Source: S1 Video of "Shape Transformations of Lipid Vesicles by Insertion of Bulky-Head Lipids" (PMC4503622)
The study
The authors make cell-sized lipid vesicles, used as model compartments for artificial cells, from POPC, POPG and cholesterol (9:1:0.5 by weight) by water-in-oil emulsion transfer. They add micelles of a phospholipid carrying a bulky polyethylene glycol (PEG) head from outside and examine the vesicles by microscopy. There are no living cells.

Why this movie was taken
To follow a single vesicle over time after micelle addition (final PEG lipid concentration 2.58 µM), complementing snapshots of many vesicles. Recording began immediately after addition. It is a single greyscale, transmitted-light view; the methods say time courses used differential interference contrast (DIC), so no fluorescent marker is shown. Vesicles hold 200 mM sucrose in 200 mM glucose buffer and sink to the glass. Playback is 15 times real speed; no clock or scale bar is visible in the supplied frames. The caption does not say whether the PEG lipid was the biotin or the carboxyfluorescein version.

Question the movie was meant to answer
Does the vesicle's outline or size change after PEG lipid is added outside, and if so how and when?

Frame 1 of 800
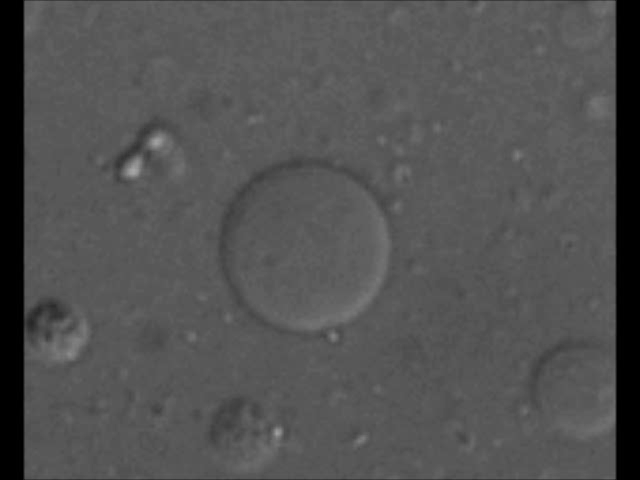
The large central vesicle is a closed lipid bilayer, mostly POPC with some negatively charged POPG and cholesterol, surrounding a sucrose solution in a glucose bath. Its membrane is fluid and bends easily but stretches only a few percent before rupturing. Water crosses it far more readily than sugar, so osmotic balance largely sets the volume, and any change in shape depends on how much membrane area is spare.

PEG-lipid micelles have just been added outside. From work on other bilayers, such lipids are expected to leave micelles and insert their tails into the outer leaflet, while the hydrated PEG head is too bulky to flip across quickly. That would enlarge the outer leaflet relative to the inner one, and crowded heads would favour outward bending. The movie asks whether this asymmetry reshapes or resizes the vesicle.

For now the vesicle shows no response: its outline is circular and smooth, without buds or tubes, and its lumen is uniform. A sphere has the least area for its volume, so little spare membrane is visible, though DIC cannot resolve fine undulations. A similarly smooth vesicle lies nearby, while smaller granular ones probably contain trapped lipid or smaller vesicles. Micelles themselves are too small to see, so insertion may already have begun undetected.

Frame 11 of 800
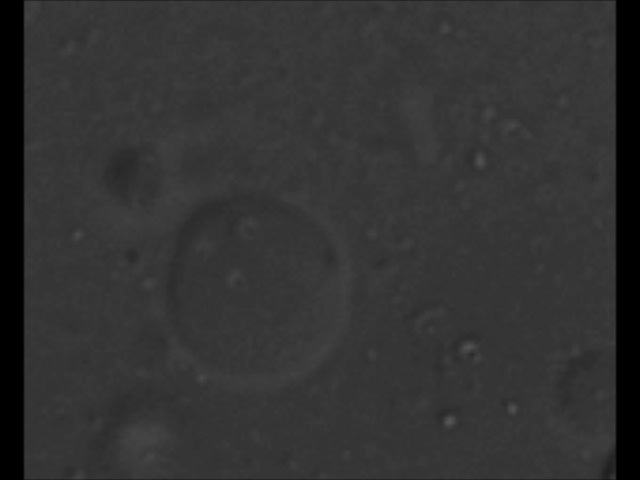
The vesicle survives as a closed compartment, but it has been displaced and its outline is now slightly uneven, several percent taller than wide, rather than a clean circle. Its neighbours have moved by different amounts, so bulk flow probably carried the objects separately, perhaps while the added solution was mixing. The opening view is one still image held on screen, so it cannot show that the vesicle was stable at first. It may predate the disturbance, making it less certain as a post-addition state than the first note implied.

The slight unevenness could mean the membrane has slackened, as expected if PEG lipids add area to the outer leaflet while enclosed volume stays nearly constant. Flow could also deform it briefly. The vesicle looks roughly a tenth wider, but a real increase that large would need far more area than stretching can supply, and the image is dimmer and defocused, so growth is unproven. No bud or tube is visible. The small particles overlapping the lumen may lie above or below the vesicle.

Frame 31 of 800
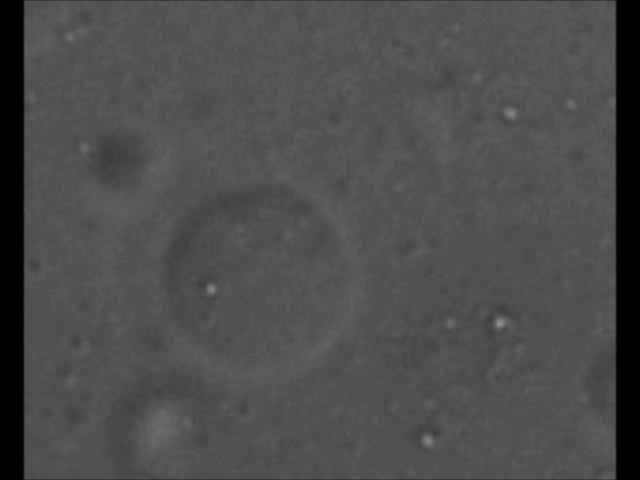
The vesicle has settled back toward a round outline, with no bud, tube or break in its membrane. The slight unevenness seen earlier has largely gone, which weakens it as a sign of lasting reshaping. Bending elasticity and any remaining tension probably smoothed a deformation caused by flow, although a slack membrane could also fluctuate and look round by chance.

Bulk flow appears to have eased: the vesicle has shifted only slightly, while small particles rearrange individually, as expected from Brownian motion plus some residual drift. One particle over the lumen changes from dark to bright, probably by moving through focus, so it need not be inside.

The rim looks slightly wider but also broader and fainter, so defocus could account for the apparent growth. PEG lipid may still be inserting into the outer leaflet, but any area gained so far has produced no clear change in shape or size.

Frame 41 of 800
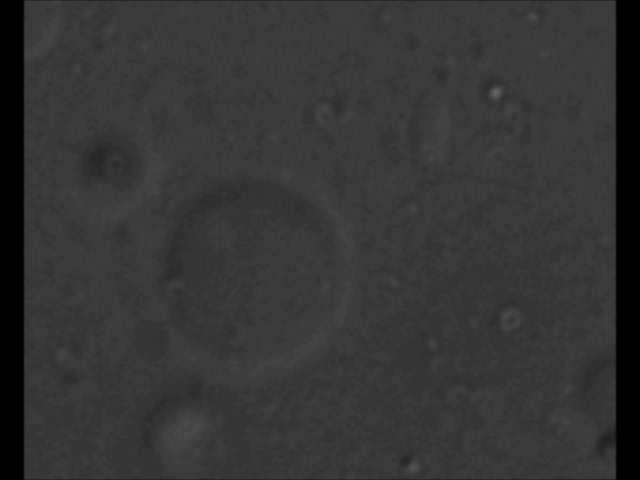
The vesicle keeps its round, closed shape, with no bud, tube or rupture and no measurable change in diameter. The apparent widening noted earlier has not continued, which favours defocus over real growth. If PEG lipid is entering the outer leaflet, the bilayer has so far absorbed the extra area without visible reshaping. Undulations too small to resolve could take up some of it, and the asymmetry may still be too small to bend the membrane outward.

The surroundings are still moving: the blurred neighbour beneath the vesicle has drifted sideways while the vesicle has barely shifted, so some residual flow or settling probably continues. The bright particle over the lumen is gone, and a faint ring now lies at the vesicle's edge. This may be the same particle out of focus, but its path between frames is not shown. It cannot be read as a bud, or as evidence that something crossed the membrane.

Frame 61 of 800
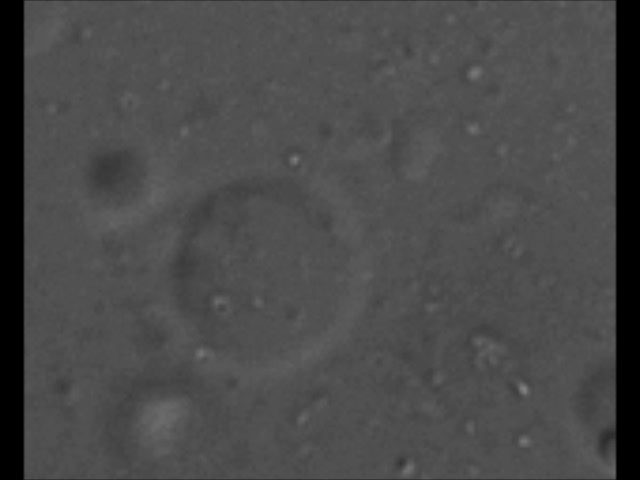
The vesicle remains closed and about the same diameter, still with no bud, tube or rupture. Its rim looks a little less even, mainly along the side facing the elongated neighbour, but the membrane there is faint and the whole image has brightened, so this is at most a hint of slack. If PEG lipid is loading the outer leaflet, spare area would first appear as soft, shallow undulations, since bending a fluid bilayer costs far less energy than stretching it. Thermal fluctuation or residual flow could look the same.

The ring at the vesicle's edge is no longer there, and a similar ring lies over the lumen, which fits a loose particle better than a membrane bud. Other particles also rearrange independently, while the vesicle drifts only slightly. The elongated neighbour looks broader and more tilted; it may be a flaccid vesicle changing shape or simply an object turning through focus.

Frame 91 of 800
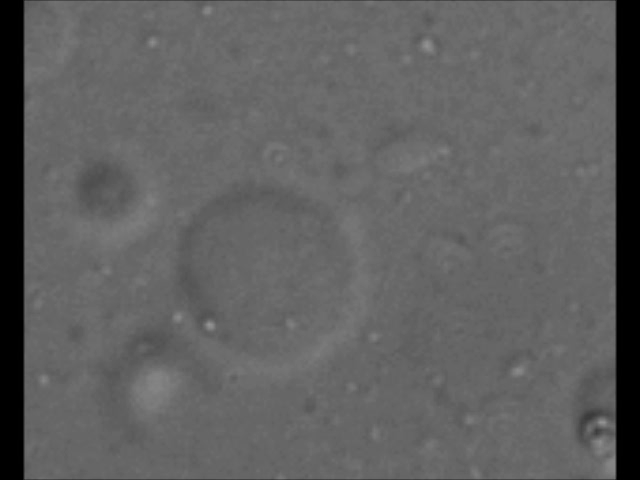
The vesicle still shows no response its outline can reveal: it stays closed and round at nearly the same diameter, without buds or tubes. The faint unevenness facing the elongated neighbour has not developed further, so it was probably a passing fluctuation or weak contrast rather than the start of reshaping. PEG lipid may be accumulating in the outer leaflet, but any added area remains too small to see or is hidden in fine undulations and out-of-plane shape.

The elongated neighbour turns progressively from upright to nearly horizontal while staying elongated, so reorientation explains most of its earlier apparent shape change. If it is a vesicle, it has more membrane than a sphere of its volume needs; nothing here shows that PEG lipid caused this.

The blurred neighbour below moves closer, and small particles keep rearranging around and over the lumen, consistent with drift and Brownian motion. Those at the rim change position too freely to count as buds.

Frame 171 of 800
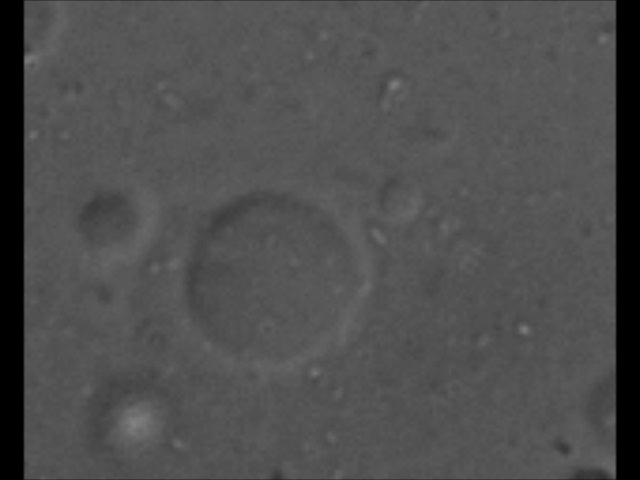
The central vesicle still holds its nearly round shape, so PEG lipid has produced no resolved remodelling. It looks about 4% narrower than in the last view and about 7% narrower than just after the early disturbance, while its rim has become a little sharper. Returning focus explains this better than a loss of contents and supports defocus as the source of much of that early widening, although a small volume change cannot be excluded. It has no bud, tube or rupture. The side facing the elongated neighbour again looks slightly uneven, but particles overlap the rim there and the unevenness does not build steadily. Inserted lipid may be adding slack, though thermal undulation would look the same.

The elongated neighbour keeps tumbling, swings upright, and ends with a small round profile about as wide as its former short axis. This fits an elongated body seen end-on, though some real rounding cannot be excluded.

The two particles near the rim move together, then apart and through focus, so they are loose rather than budding. The blurred neighbour below approached earlier but has now drifted away, showing no sign of lasting adhesion to the vesicle.

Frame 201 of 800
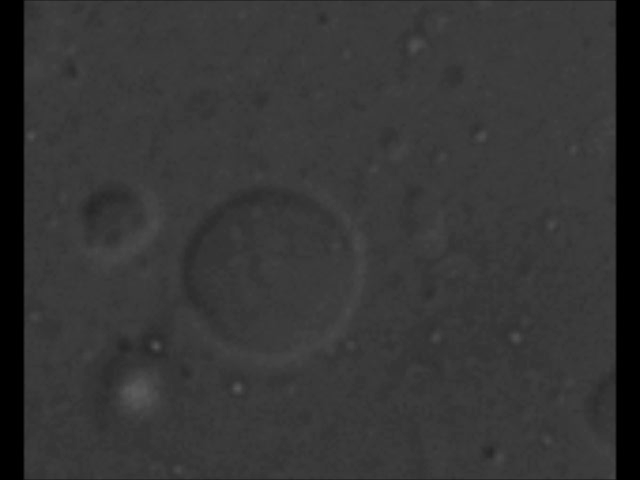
The membrane relaxes back to a smooth, nearly circular outline after a brief shallow distortion, so the vesicle still shows no lasting reshaping. Early in the interval, its side toward the small round neighbour looks flatter and the opposite rim less even; by the end both have rounded up, with the diameter unchanged within the blur. A distortion that reverses this way fits a fluid bilayer with a little slack, undulating thermally or pushed by residual flow. Inserted PEG lipid could contribute to that slack, but spare area present from the start would look the same. Nothing suggests that outer-leaflet excess has yet forced a bud or tube.

A faint patch persists just outside the rim facing the blurred neighbour, but it has no clear boundary and cannot be called a membrane protrusion. Bright particles that touch the lower rim later lie clear of it or elsewhere, as loose particles would. The tumbling neighbour fades, probably leaving focus, so its earlier rounding remains unresolved.

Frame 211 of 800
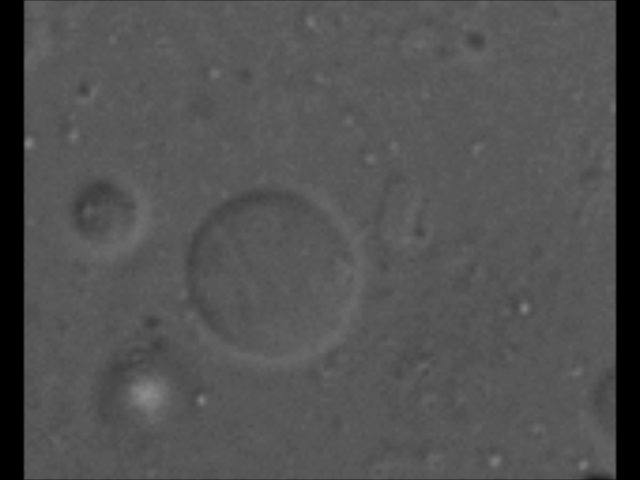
The central vesicle still holds its closed, nearly circular shape and its diameter, so any PEG lipid entering the outer leaflet has not yet forced a resolvable change. The smooth outline reached after the last brief distortion persists. The faint patch outside the rim is now less distinct, with two small bright spots at the membrane nearby. These are probably loose particles passing or resting there; one view cannot exclude tiny buds, but they would have to stay attached or grow to support that reading.

The elongated neighbour is visible again beside the vesicle, upright and clearly longer than wide. If it is the same body, its earlier round profile was most likely an end-on view rather than lasting rounding. A faint streak lies between it and the central vesicle's rim, too weak to call a membrane tether. The small round neighbour has drifted slightly away and shows more internal texture, which a focus change could explain.

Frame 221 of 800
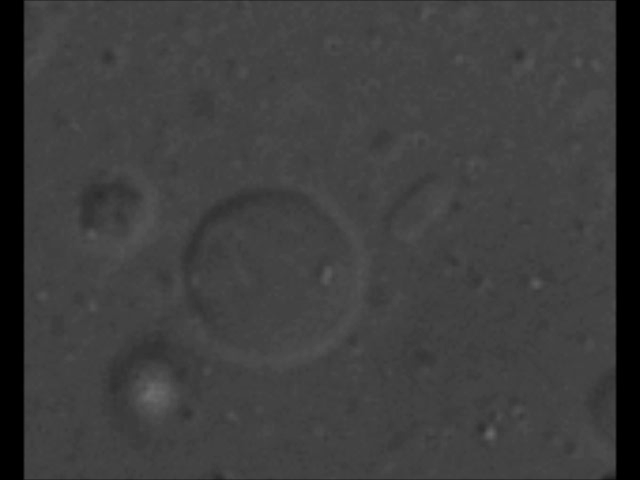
The central vesicle stays closed and nearly circular, so any PEG lipid in its outer leaflet has still not driven visible reshaping. The two bright spots at its membrane are no longer there, which favours loose particles over tiny buds, since a bud would normally stay attached to its parent bilayer. The diameter is at most about 2% larger, within the scatter of the rim in this dimmer image, so neither growth nor new slack can be claimed.

A bright particle now overlaps the lumen near the side facing the elongated neighbour. It could lie above, below or inside the vesicle, and its appearance alone does not show passage through the membrane.

The elongated neighbour has tilted from upright to diagonal while staying elongated, again fitting a tumbling body. The faint streak toward the central vesicle is gone, weakening any idea of a tether. The small round neighbour has drifted back slightly, so loose bodies are still moving independently.

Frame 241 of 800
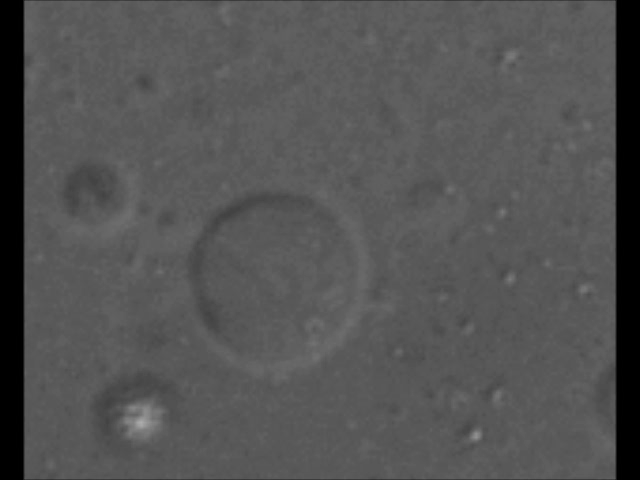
The central vesicle keeps its volume and closed, nearly circular shape, so PEG lipid in its outer leaflet, if present, has still produced no clear remodelling. The side facing the elongated neighbour looks slightly uneven midway, then smooth again. This is no more than the shallow fluctuations seen before, as a bilayer with little spare area would show. The diameter is unchanged through the interval, so the marginal widening in the last view was not the start of growth.

The bright particle over the lumen disappears. A speck then sits at the rim, and later small ring-like spots overlap the lumen farther along that side, with a faint streak just outside. These could be one or several loose particles; no neck or growing bud ties them to the membrane.

The elongated neighbour fades, probably by turning or leaving focus. The blurred and small round neighbours both move away from the vesicle, again showing no lasting adhesion.

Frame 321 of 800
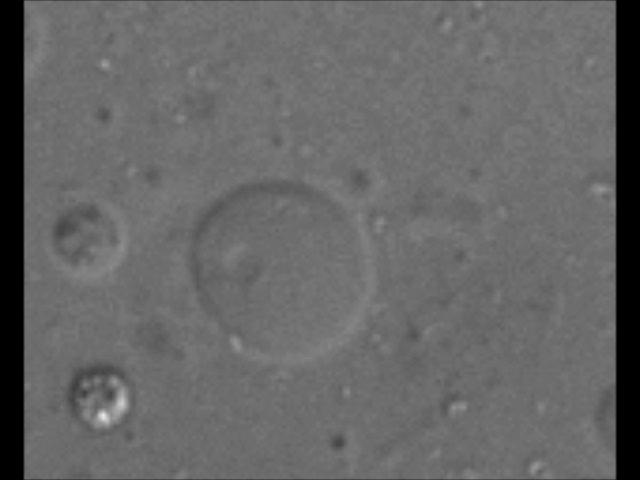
The central vesicle's membrane now shows a clearer sign of slack: its outline becomes briefly taller than wide, by about 6-8%, then is nearly round again by the end. Bending a closed bilayer that far at fixed volume needs well under one percent spare area, so a small excess would allow it. PEG lipid entering the outer leaflet could supply that excess, but slack present from the start or a push from residual flow would look the same. The mean diameter rises by about 4% just before the elongation and holds, which could be slight flattening or a shift of focus and does not establish growth. No bud or tube persists.

A soft patch over the lumen, near the side facing the small round neighbour, persists through the later part of the interval while changing from streak to ring to paired light and dark. It is probably one body turning or shifting focus; it might be inside, above or below, and does not establish inward budding. A bright speck at the rim also lacks a visible neck.

The formerly blurred neighbour comes into focus as a round body packed with granules, probably trapped lipid or smaller vesicles, not newly formed contents.

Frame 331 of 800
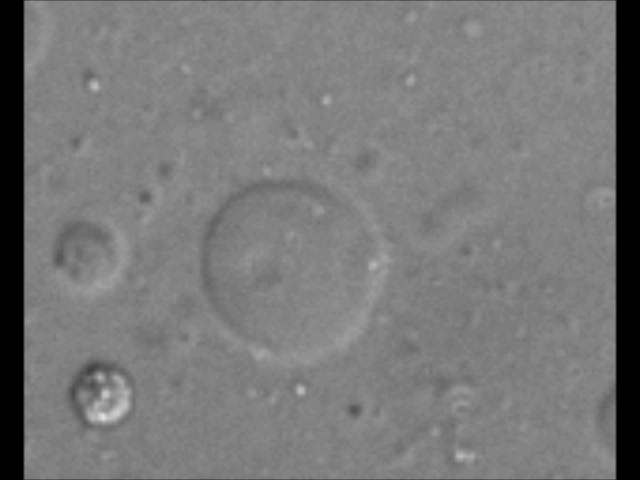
The central vesicle stays closed and nearly round after its brief elongation, so that slack has not developed into lasting remodelling. Its diameter matches the last view to within the blur of the rim. It has drifted away from the small round neighbour, while the granular body has barely moved, so the two are being displaced separately.

The paired light and dark patch over the lumen shifts in the same direction as the vesicle, but farther. This fits a mobile body inside, though one drifting above or below could do the same. The rim speck seen earlier may be the one now farther along the lower membrane, and new specks lie on the side facing the elongated neighbour. Sliding or passing particles explain these as well as tiny buds do, since no neck is visible.

Granules in the granular neighbour rearrange within an outline of constant size, consistent with mobile contents or rotation. The small round neighbour's texture fades, probably through focus or turning rather than loss of contents.

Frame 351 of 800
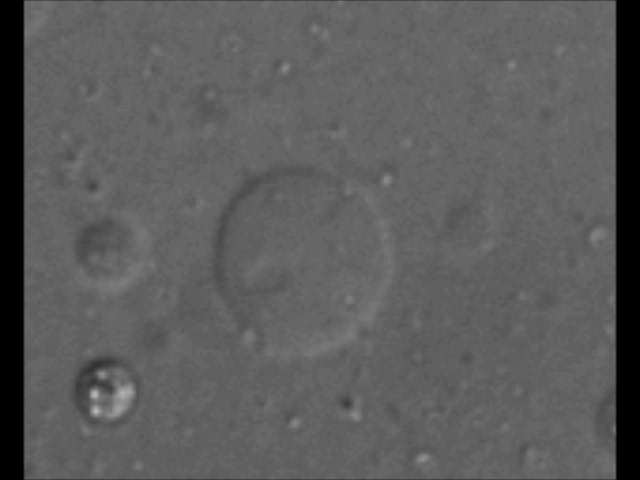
The membrane again shows slack: the central vesicle is nearly round midway, then ends roughly 7% taller than wide, with a flatter stretch along the lower rim facing the granular body. Its mean diameter is unchanged within the blur, so the bilayer has bent at near-constant volume rather than grown. Coming soon after a similar elongation, this favours a little spare membrane over a single disturbance. PEG lipid could be supplying that area, but undulation of pre-existing slack or a push from flow remains possible, and the rim is faint in this dimmer view.

A bright speck stays at the lower rim throughout, shifting along it beside the flatter stretch. It may be an adhering particle or a tiny bud; no neck is visible. The specks on the opposite rim do not persist.

The lumen patch becomes a curved streak. It keeps pace with the vesicle's sideways drift while sinking relative to the rim, as a mobile body trapped inside would do, though one lying above or below is not excluded. The granular body's contents rearrange again without a change in size.

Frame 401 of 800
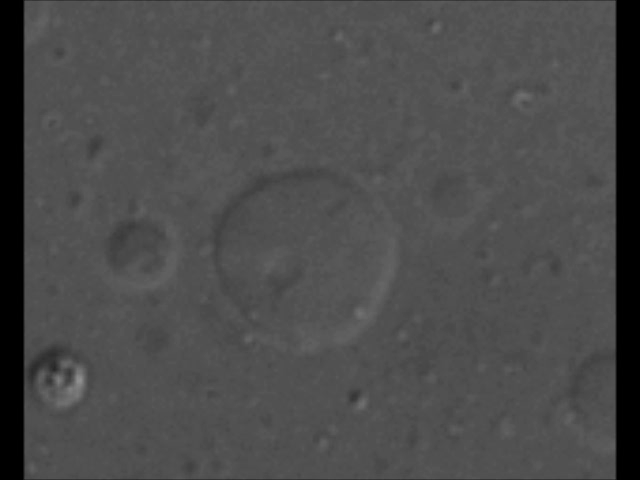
The membrane has relaxed again: the central vesicle begins about 7% taller than wide, loses that elongation over the interval and ends nearly circular, with its mean diameter unchanged within the blur. This fits a fluid bilayer with a little spare area fluctuating at almost constant volume. PEG lipid may have added some of that area, but it has not locked the vesicle into a new shape.

The rim speck fades from view, and a fainter one later appears near the same place. A particle moving through focus explains this at least as well as a tiny bud, and there is no neck. A pale, rounded patch near the opposite lower rim is also brief.

The lumen patch cycles through disc, ring and streak but stays over the same part of the vesicle while neighbours move in different directions. It has now travelled with the vesicle since it first became clear, which favours an enclosed or membrane-bound body, though its depth remains unknown. The granular body drifts away as the small round neighbour approaches, with neither clearly changing size.

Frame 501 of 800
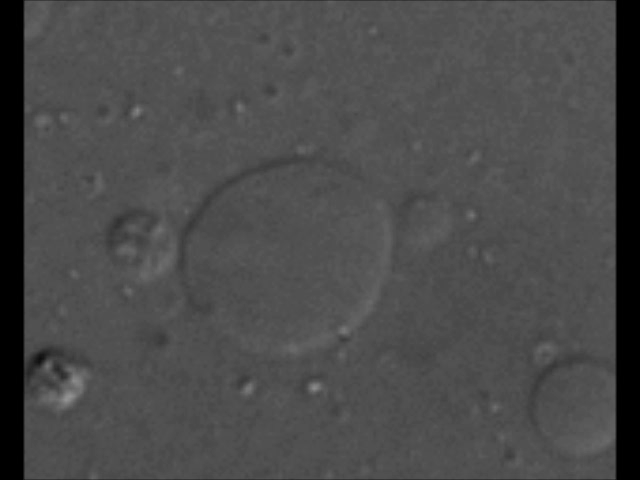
The central vesicle now has clearly more slack: its membrane deforms continually instead of making occasional shallow excursions. It becomes nearly a fifth taller than wide, returns almost to a circle, flattens along the rim to nearly a fifth wider than tall, and ends still wider than tall. An angular shoulder toward the faint neighbour on its far side comes and goes, arguing against a stable bud or tube. Shapes this floppy require membrane area beyond that of a sphere. This strengthens the case for PEG lipid adding area to the outer leaflet, although flow or water loss could contribute.

The mean projected diameter jumps by about a tenth between two successive images, reaches about 14% in the next, and stays there. A slack vesicle can widen this much by flattening at constant volume, at a cost of about 3% of area, but a focal change could explain part of it, so swelling is not shown.

The lumen patch disappears in the same step as the jump and does not return. An enclosed membrane body opening out could have released spare area, but this is a guess: a focus shift or a body moving away would also remove it from view. The nearby granular bodies stay much rounder.

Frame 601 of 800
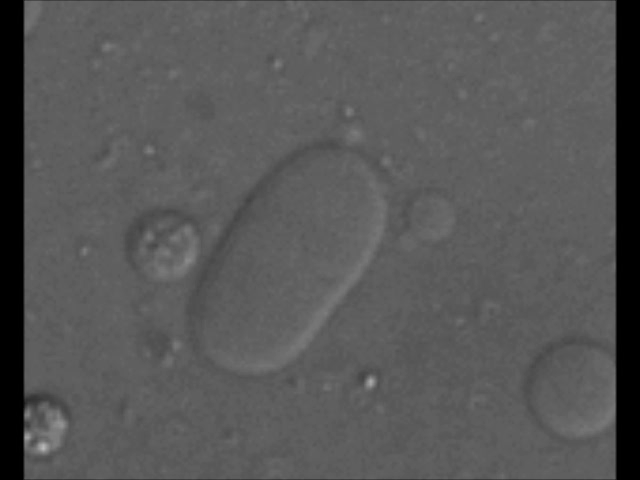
The central vesicle has passed from floppy fluctuation to a sustained shape change: the membrane becomes egg-shaped, lengthens rapidly, then narrows more slowly into a smooth capsule nearly twice as long as wide. The long axis now exceeds the earlier diameter while the short axis has shrunk, so tilting or defocus alone cannot explain it.

If the capsule is round in cross-section, its volume is close to that of the sphere seen before the floppy phase, so the intervening width probably came from flattening rather than swelling. It needs roughly 8% more area than a sphere of equal volume, beyond what stretching can supply. PEG lipid inserting into the outer leaflet would add area and, in bilayer models, an outer-leaflet excess favours elongated shapes. Water loss could also free membrane. The smooth vesicle nearby stays round, as do the granular bodies, which argues against a strong shared flow.

The faint neighbour is now a small smooth sphere. It probably is the body that earlier looked elongated; a small lobe shows briefly on its rim, and a much smaller sphere sits against it at the end. This may be a second budded vesicle or a captured particle.

A corner at one end of the central vesicle beside loose particles appears mid-interval and then smooths away, so it was no lasting bud. The compartment remains closed.

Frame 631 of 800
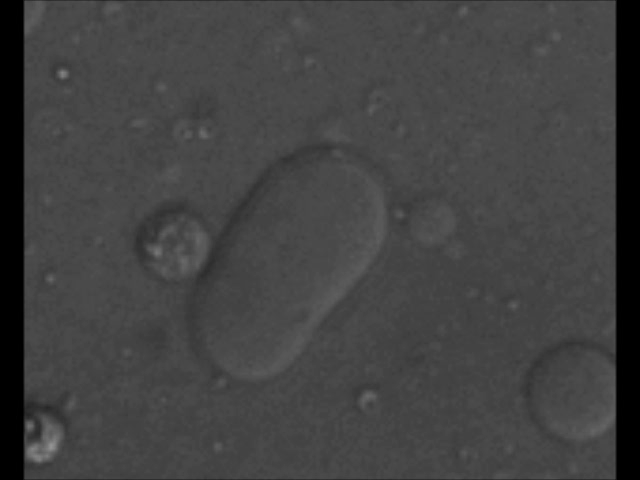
The vesicle keeps its elongation but is still floppy: the membrane flexes from one side to the other without lengthening. The side away from the granular body first bulges outward while the opposite side straightens. Later the bulge reverses into a shallow dent nearer the lower end, leaving a slightly kidney-shaped capsule with a rounder tip. Length and width stay close to their earlier values, so the spare area is being redistributed rather than visibly increased. Such low-energy bending suits a slack fluid bilayer, and PEG lipid retained in the outer leaflet could keep it elongated, though the cause of the slack remains unproven.

The dent is deeper than the faint concavity noted before, but it came back after a reversal and lies on one side only. It could be a fluctuation or the start of a waist; it is not yet a neck. The granular body moves up to the rim without clearly indenting it, so contact may be only apparent overlap. The smooth round neighbour again stays round, arguing against strong shared flow.

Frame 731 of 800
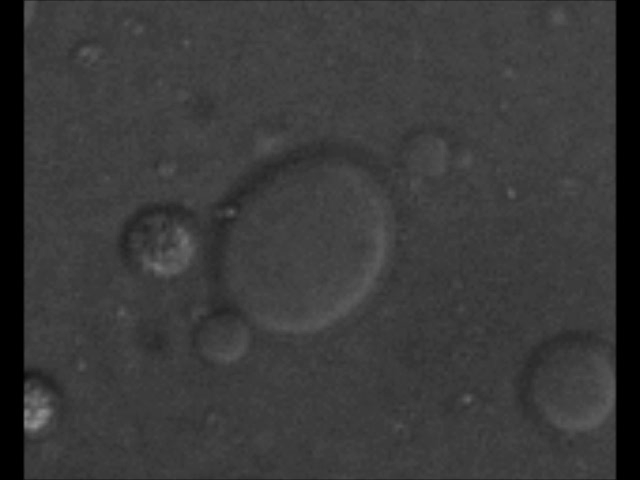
The vesicle has budded: its membrane has passed from capsule to pear to a large body with one small, smooth sphere at its narrower end. The lower end tapered gradually and the one-sided dent returned. Both flanks then became concave around a short finger, which gave way to the sphere between two successive images while the main body shortened by about a quarter and rounded. The dent in the last note was therefore probably an early stage of a waist.

The sphere sits near where the fingertip was and matches the parent's smooth lumen, so a drifting neighbour is unlikely. Assuming round cross-sections, it holds roughly 8% of the membrane but only 2-3% of the volume, so spare area could be packed into a bud without swelling or much loss of contents. In light-driven vesicles given extra area and outward curvature, a fluctuating sphere likewise becomes prolate and expels a small bud on a thin neck [PMC6096984]. That fits PEG lipid inserted from outside, though the movie alone cannot prove the cause. The two bodies still touch; whether a narrow neck joins them is unresolved, so separation is not shown.

The small sphere beside the faint neighbour stays against its rim in most views as that neighbour drifts, so this may be a second budded vesicle.

